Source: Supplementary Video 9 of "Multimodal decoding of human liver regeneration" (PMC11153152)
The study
The authors profile healthy and acutely failing human livers, and use paracetamol (acetaminophen, APAP) injury in mice to study how the liver repairs itself. APAP kills hepatocytes around the central veins.

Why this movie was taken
It is a close view of hepatocytes in the liver of a living, anaesthetised Hep;tdTom mouse, 36-42 h after APAP. AAV8.TBG.Cre switches on cytoplasmic tdTomato in hepatocytes (red); other cells are not labelled. Multiphoton intravital imaging; the methods give z-stacks (40-50 µm) every 10 min for 6 h. Single panel. "Necrotic region" is labelled at upper left; white arrowheads mark hepatocytes the authors single out. A clock is at lower right, reading zero in the first frame. Printed scale bar 5 µm.

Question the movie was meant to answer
What do individual hepatocytes next to the necrotic region do over this period, in shape, edges and position?

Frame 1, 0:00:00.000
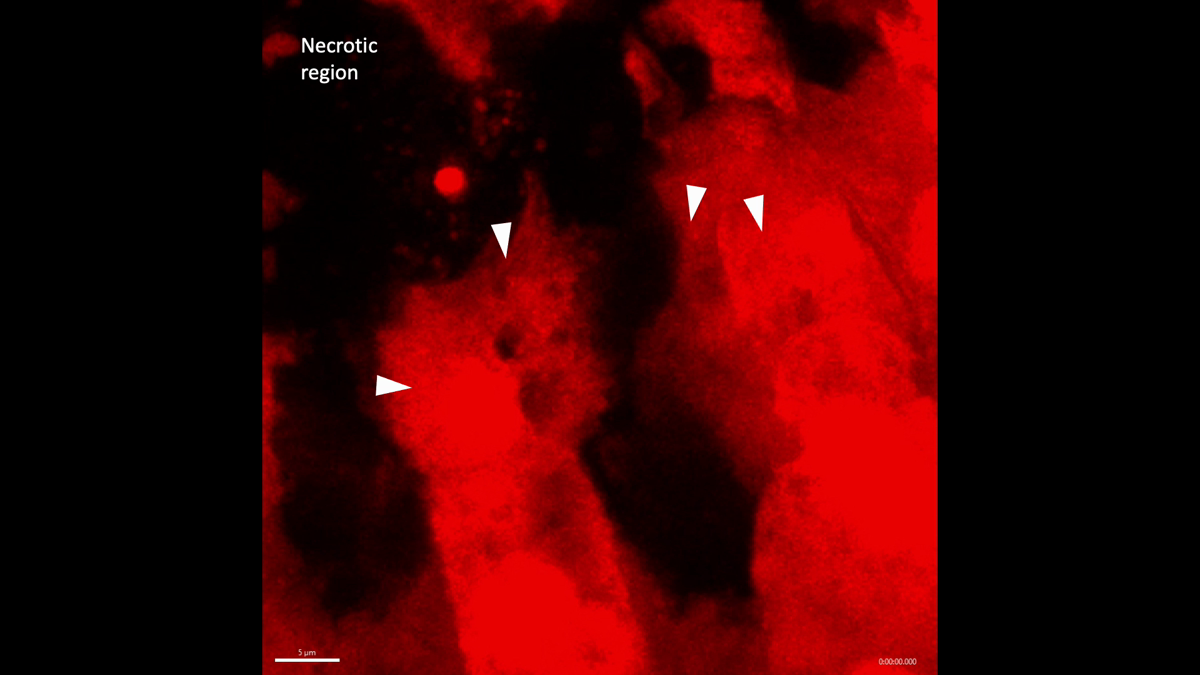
Hepatocytes normally sit in one-cell-thick plates between blood sinusoids, polarised, held by junctions to their neighbours and largely stationary. Those around the central vein are rich in the cytochrome P450 enzymes that turn paracetamol into the reactive metabolite NAPQI, so they die first, and surviving hepatocytes must restore the lost tissue by dividing, enlarging or moving in. At 36-42 h, this movie tests whether cells at the wound border change shape and position.

The border is already sharp: the necrotic region has lost nearly all cytoplasmic tdTomato, leaving specks and one compact round body, probably remnants of dead hepatocytes. Beside it, the surviving hepatocytes keep strong tdTomato, which suggests their membranes are intact. The left marked group ends in a narrow, tapering point directed into the necrotic region, unlike the blunt polygonal outline of a resting hepatocyte. That could be an early protrusion, but it could also be a cell squeezed or left exposed by its neighbours' death; one frame cannot show movement. Small round tdTomato-free spaces in its cytoplasm are probably vacuoles or lipid droplets, common in stressed hepatocytes. The unlabelled gaps between cell groups are probably sinusoids, although dead or unlabelled cells could also occupy them.

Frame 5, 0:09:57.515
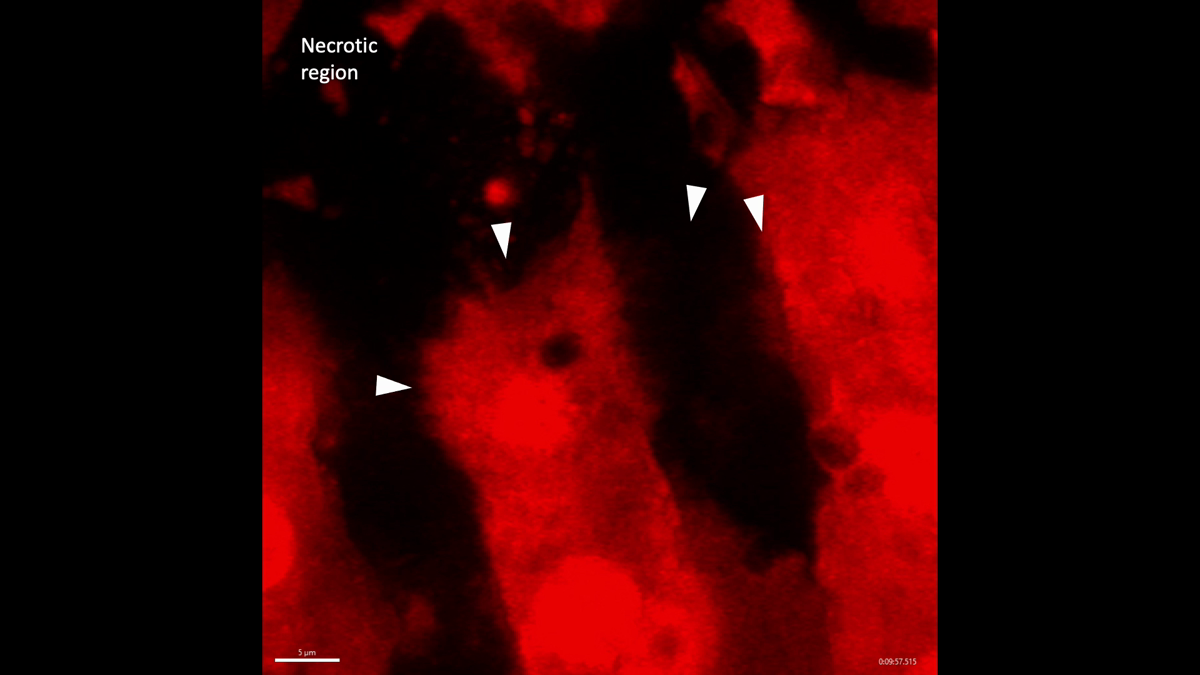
The border hepatocytes have not yet clearly crawled anywhere: the marked left group, its pointed tip and vacuole, and the compact debris body in the necrotic region have all shifted by about 4 µm in nearly the same direction. Dead remnants cannot migrate, so breathing or slow tissue drift probably carried everything along. Relative to the debris, the tip has barely advanced, and its distance from the large round tdTomato-rich area behind it, probably the nucleus, is almost unchanged. The hepatocyte therefore holds its taper over ten minutes, rather than rapidly extending and retracting it.

The right-hand hepatocytes differ. Their dim margin has disappeared and the unlabelled gap has widened beyond what the shared shift explains. A thin edge may have retracted, but a small change in depth is at least as likely, because the vacuole in the left group has also become sharper and darker while a fainter one beside it has gone.

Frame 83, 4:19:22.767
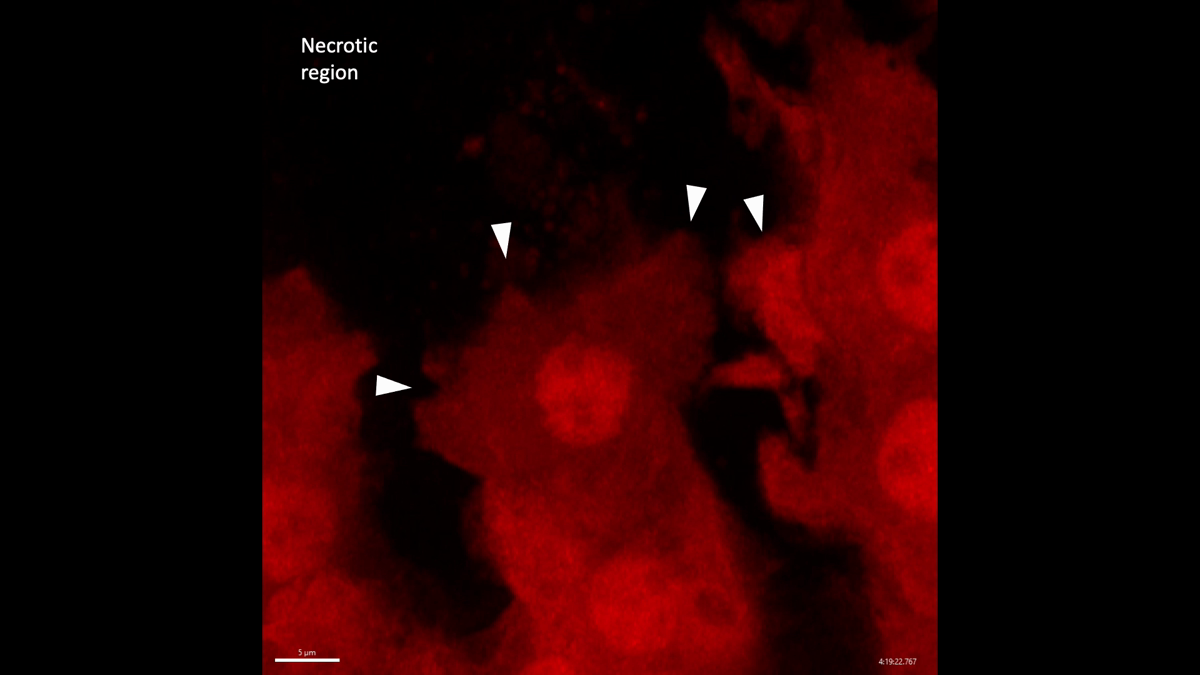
The border hepatocytes have changed outline: the left marked cell, tapered at 0:10, now has a broad, angular front, and the facing right-hand tissue shows a lobe and a thin process. The gap at the arrowheads is about 2 µm rather than 13 µm by the printed bar, but not all of this is spreading. A dim right-hand margin already filled much of that gap at 0:00. At 0:20 faint tdTomato already covers the ground beside the left cell's tip, almost up to the line where the bright front stands at 0:40. The front nucleus's outline enlarges in the same step, so a depth change probably brought part of the front into view.

Slower changes follow after 1:20, when the view is steadier: the left cell's flank fills out and the thin process lengthens, as actin-driven protrusion would do. The nuclei mostly share the tissue's shift, so the cells changed their edges rather than migrating wholesale. The same study describes a migratory ANXA2-positive hepatocyte state, but this movie cannot identify it.

The earlier point faded as the broad front persisted, so it was not a lasting leading tip. tdTomato brightens in most cells until about 1:20 and then fades steadily in all of them, so photobleaching can explain only the later loss.

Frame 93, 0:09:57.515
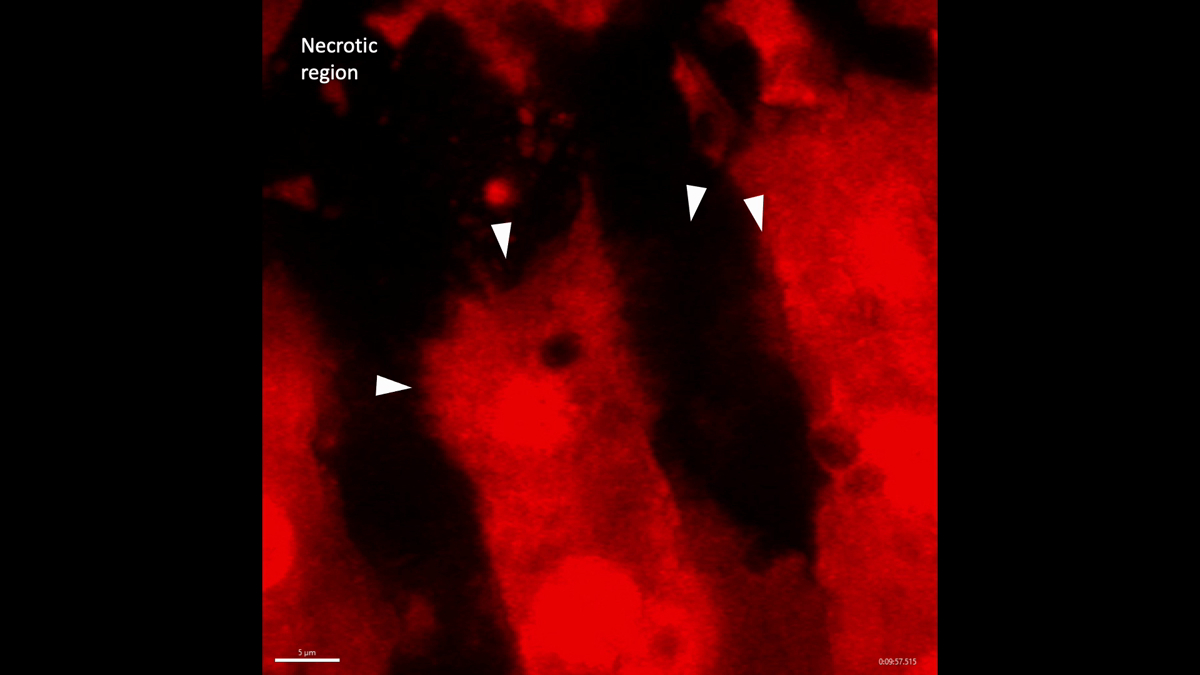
The clock has returned to 0:09:57, so the recording is being replayed: the hepatocytes did not retract, and their tdTomato did not recover. The only new time is about twenty minutes up to 4:39, when the left cell's broad front and the right-hand lobe and thin process essentially held. The new outline is therefore stable, probably supported by cytoskeleton and adhesion, rather than a brief ruffle.

Setting early beside late shows what moved. The left group's two nuclei shift together by about 4 µm but stay roughly 16 µm apart, and the right-hand nuclei shift similarly. The cell bodies therefore kept their arrangement while the outlines changed, favouring local extension over wholesale migration.

tdTomato did not fade equally. At 4:39 the front cell's cytoplasm nearest the dead tissue is only about 0.6 times as bright as the cytoplasm well behind its nucleus, but at 0:10 that ratio was already about 0.7. The front of this cell was therefore probably thin or sloping from the start, and leakage is not needed to explain it.

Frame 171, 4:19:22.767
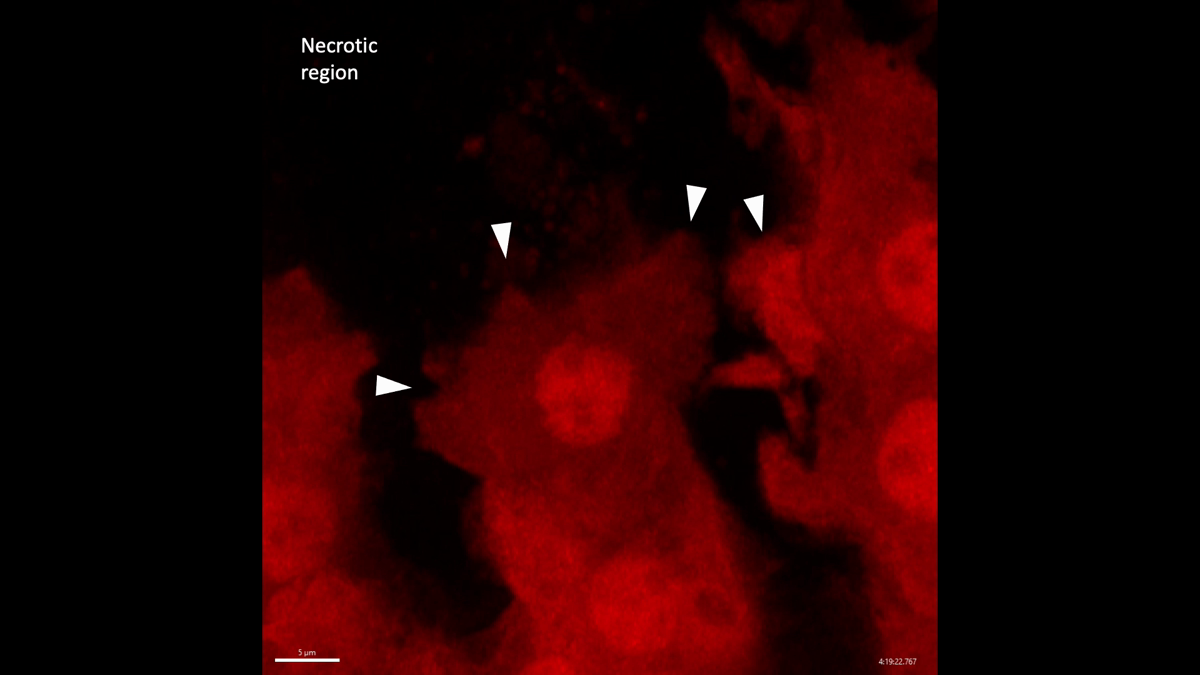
The clock has jumped forward through the same recording, so this is the earlier change of shape replayed, not a second burst. Its order is now clearer. The left hepatocyte's broad front is not yet bright at 0:20 and stands in place by 0:40. Between 1:00 and 1:20 its left flank and the right-hand tissue change abruptly together, while cells and debris all shift by about 2 µm. Vacuoles or nuclear outlines change in both steps, and hepatocytes in a second field with the same clock (Supplementary Video 8) also change view then, so depth jumps probably contribute to both.

After 1:20 the view is steady and the changes are gradual. The left flank's point blunts into a broader face about 1.5 µm farther out by 2:20, and the thin process lengthens across the right-hand gap. These are the better candidates for actin-driven protrusion into space left by lost neighbours. The far-left neighbour's edge keeps its distance from the front cell's nucleus, so it does not visibly advance.

The nuclei stay round and single, with dim patches that are probably nucleoli, so no visible division drives the change. The right-hand lobe ends brighter than the cytoplasm behind it across a sharp line, so it may belong to a separate, overlapping hepatocyte.

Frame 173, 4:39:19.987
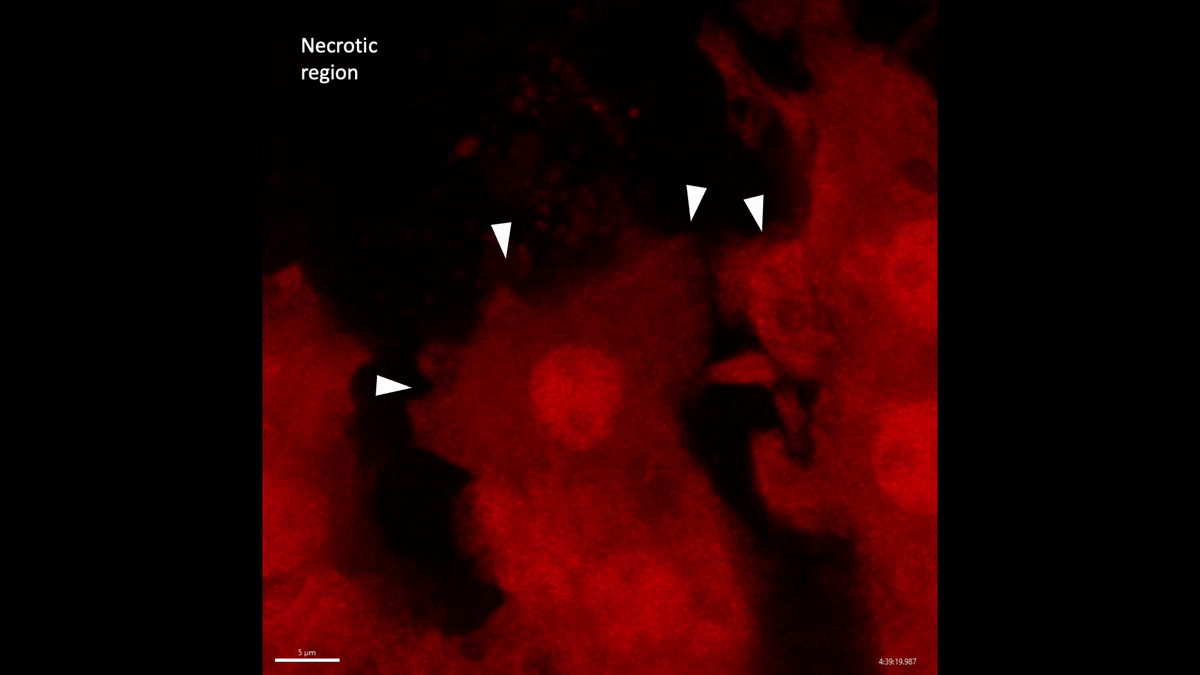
The border hepatocytes hold the spread shape they had already reached, with no new advance in these twenty minutes. Nuclei, cell fronts and even debris in the necrotic region shift together by about 0.5 µm, so this is tissue drift rather than crawling. The gap between the facing cells at the right-hand arrowheads stays at roughly 1 to 2 µm without closing, and the thin process still spans most of the opening below it. The outline therefore changed early and has reached a plateau, perhaps because contact or adhesion limits further protrusion.

The right-hand lobe is the main change: it loses much of its extra tdTomato brightness, its sharp boundary softens, and a small round dim spot appears inside it. That is probably a vacuole or nucleolus entering the plane, since the left group's rear nucleus also blurs, suggesting a slight depth change. This weakens my earlier inference from brightness that the lobe is a separate hepatocyte; the question stays open.

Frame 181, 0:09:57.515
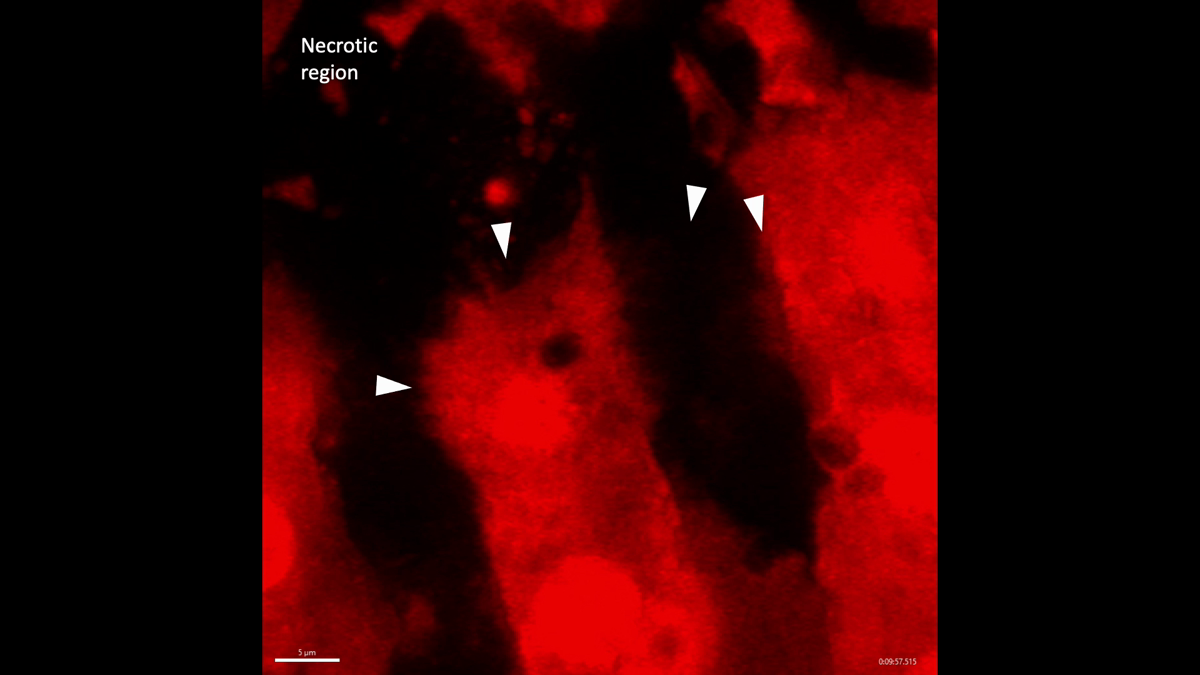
The surviving hepatocytes have not pulled back from one another or regained tdTomato: the clock has wrapped from 4:39 to the start, so the recording is replaying and no new biological time has passed.

The replay shows why the right-hand gap is a poor measure of spreading. At 0:00 a dim margin of the right-hand hepatocytes already lies about 2 to 5 µm from the left cell's flank, and by 0:10 that space has opened to about 13 µm. Its later narrowing may partly be a thin edge returning, or the same edge coming back into the plane. Depth probably contributes, because a ringed vacuole appears at the right-hand border in the same ten minutes.

The left cell looks tapered at both early times and broad-fronted at 4:39. Its taper may not be its whole outline, however: at 0:10 faint tdTomato lies in the gap beside the tip, where the necrotic region is almost black, so some of the cell may sit just outside the plane. Its old tip reached farther ahead of the nucleus than the later front, so whatever its cause, the change was a broadening rather than an advance into the necrotic region.

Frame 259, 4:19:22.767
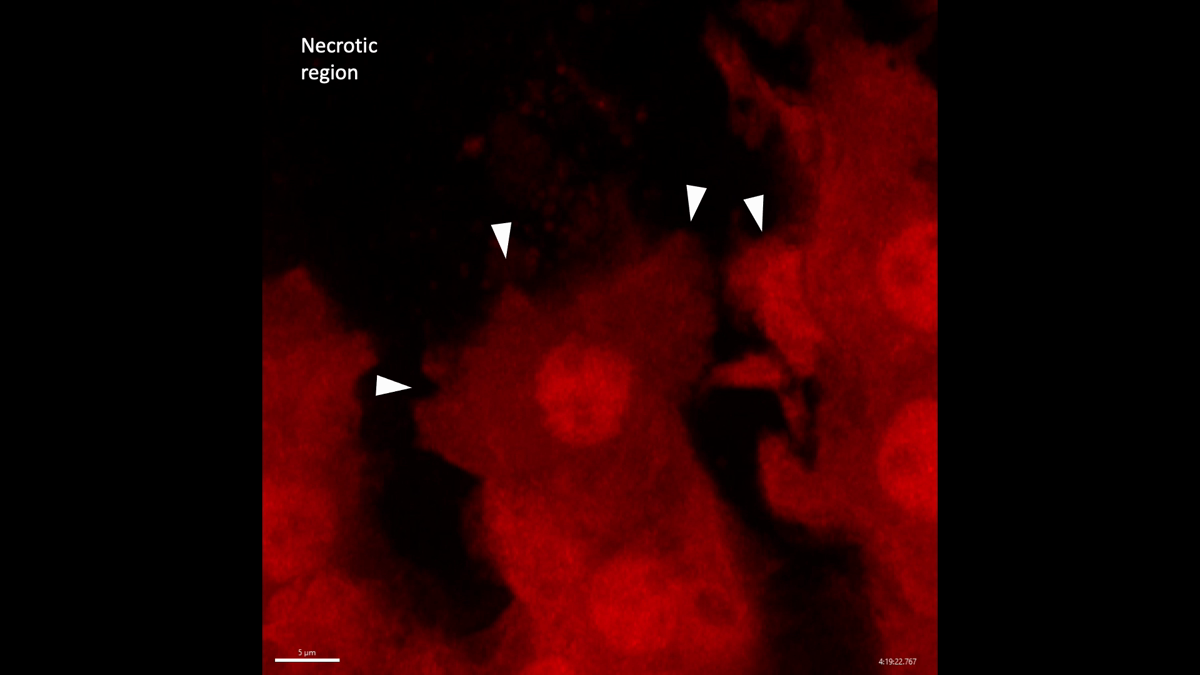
The movie has jumped forward through the same recording, so the surviving hepatocytes are repeating a known change of shape. The order of events shows how the left cell's front changed. At 0:50 its old tip is still there as a faint spike, while the new front stands about 5 µm to one side; the spike then fades in place over some two hours. The cell therefore did not swing its tip sideways. A dim skirt already lay beside the tip at 0:20, so the second edge may be newly built, a thin sheet that thickened, or a part of the cell that came into the plane. Once bright, the front does not advance: it stays about 12 µm ahead of the nucleus. The nucleus stays round, without fragmenting, which argues against death.

The right-hand lobe begins about as bright as the cytoplasm behind it. From about 3:20 a brighter body appears at the lobe's rear side and widens from roughly 2 to 4 µm by 4:19, toward the left cell. It could be an overlapping hepatocyte spreading across the lobe or one rising into the plane, so brightness alone does not settle whether the lobe is a separate cell.

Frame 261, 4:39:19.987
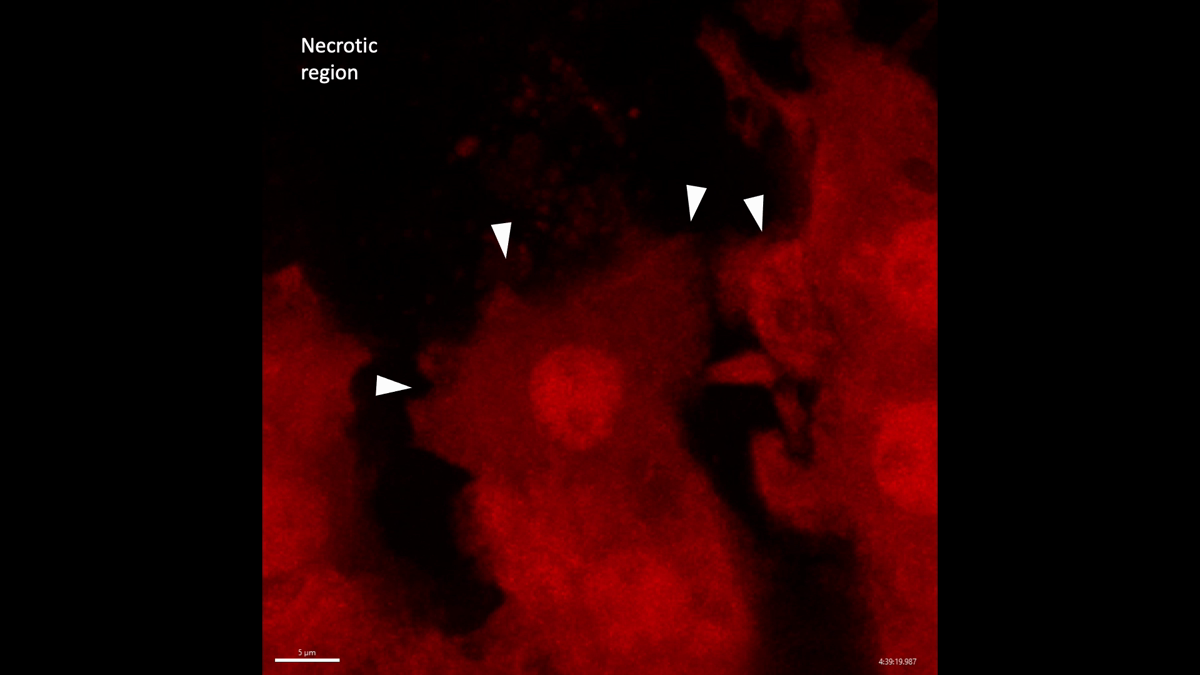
The border hepatocytes are holding their spread shape. This is the same twenty minutes already described, so it is not a second plateau. The left cell's front, nucleus and flank shift together with the dead remnants by about half a micrometre, which is tissue drift, and the gaps to both neighbours stay open.

The right-hand lobe now shows a brighter rim around a dim spot about 2 µm wide. A vacuole is one reading; a nucleus with a nucleolus, grazed at its edge, is another. Because a vacuole in the rear of the left group fades while one in the upper-right tissue darkens, different depths are probably being sampled, rather than vacuoles forming or bursting.

The thin process no longer joins the right-hand lobe in this plane: a dim line separates its base from the lobe at 4:19 and partly remains now. It was continuous with that lobe when it first appeared, so it probably belongs to the right-hand tissue and any remaining connection may lie just outside the plane.

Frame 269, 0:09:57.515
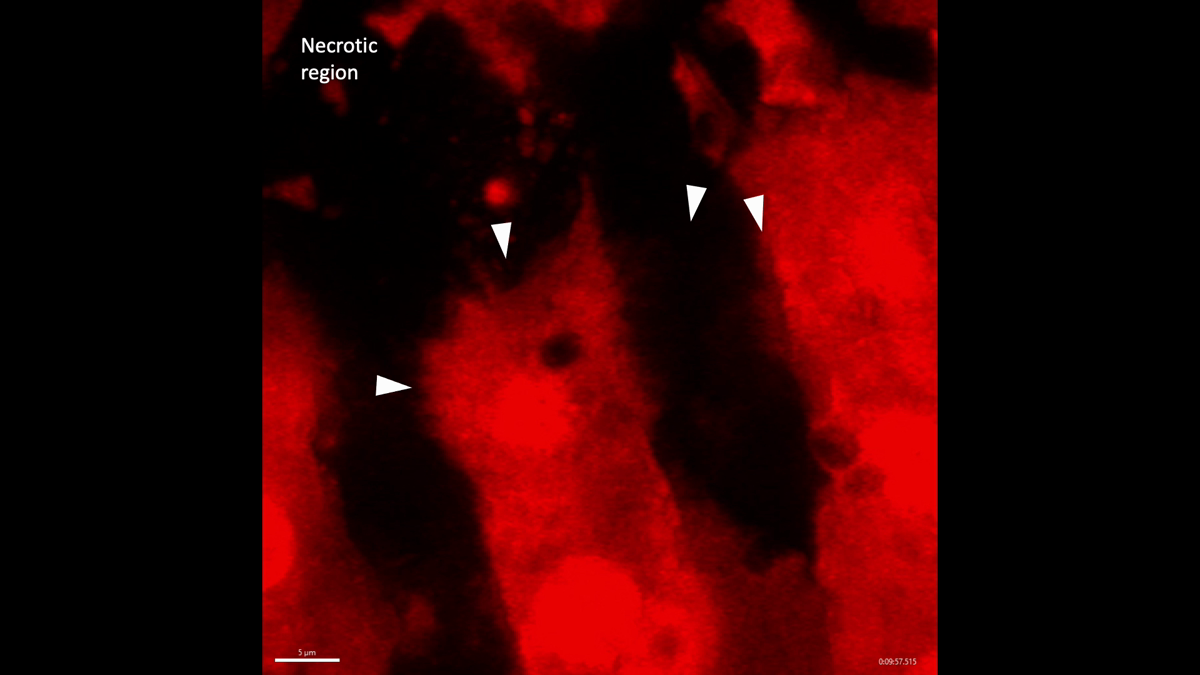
The border hepatocytes have not rounded back up. The clock has wrapped to the start, so this is a replay and no new biological time has passed.

Setting start beside end shows the dead area changing too. At 0:10 it holds a compact round remnant and several larger tdTomato-positive fragments; by 4:39 mostly faint specks remain. The surviving cells dimmed but kept their tdTomato, so uniform bleaching alone explains this poorly. Neutrophils, monocytes and macrophages take up necrotic debris in mouse liver after paracetamol (PMC11696981) and could be removing it here, but they are unlabelled, and pieces may simply have left the plane.

The right-hand gap did not narrow everywhere. Dim tissue joins its two sides behind the front at 0:00 and 0:10, yet a dark channel lies there at 4:39. Either a thin contact separated or a deeper cell left the plane, so any spreading is local to the front.

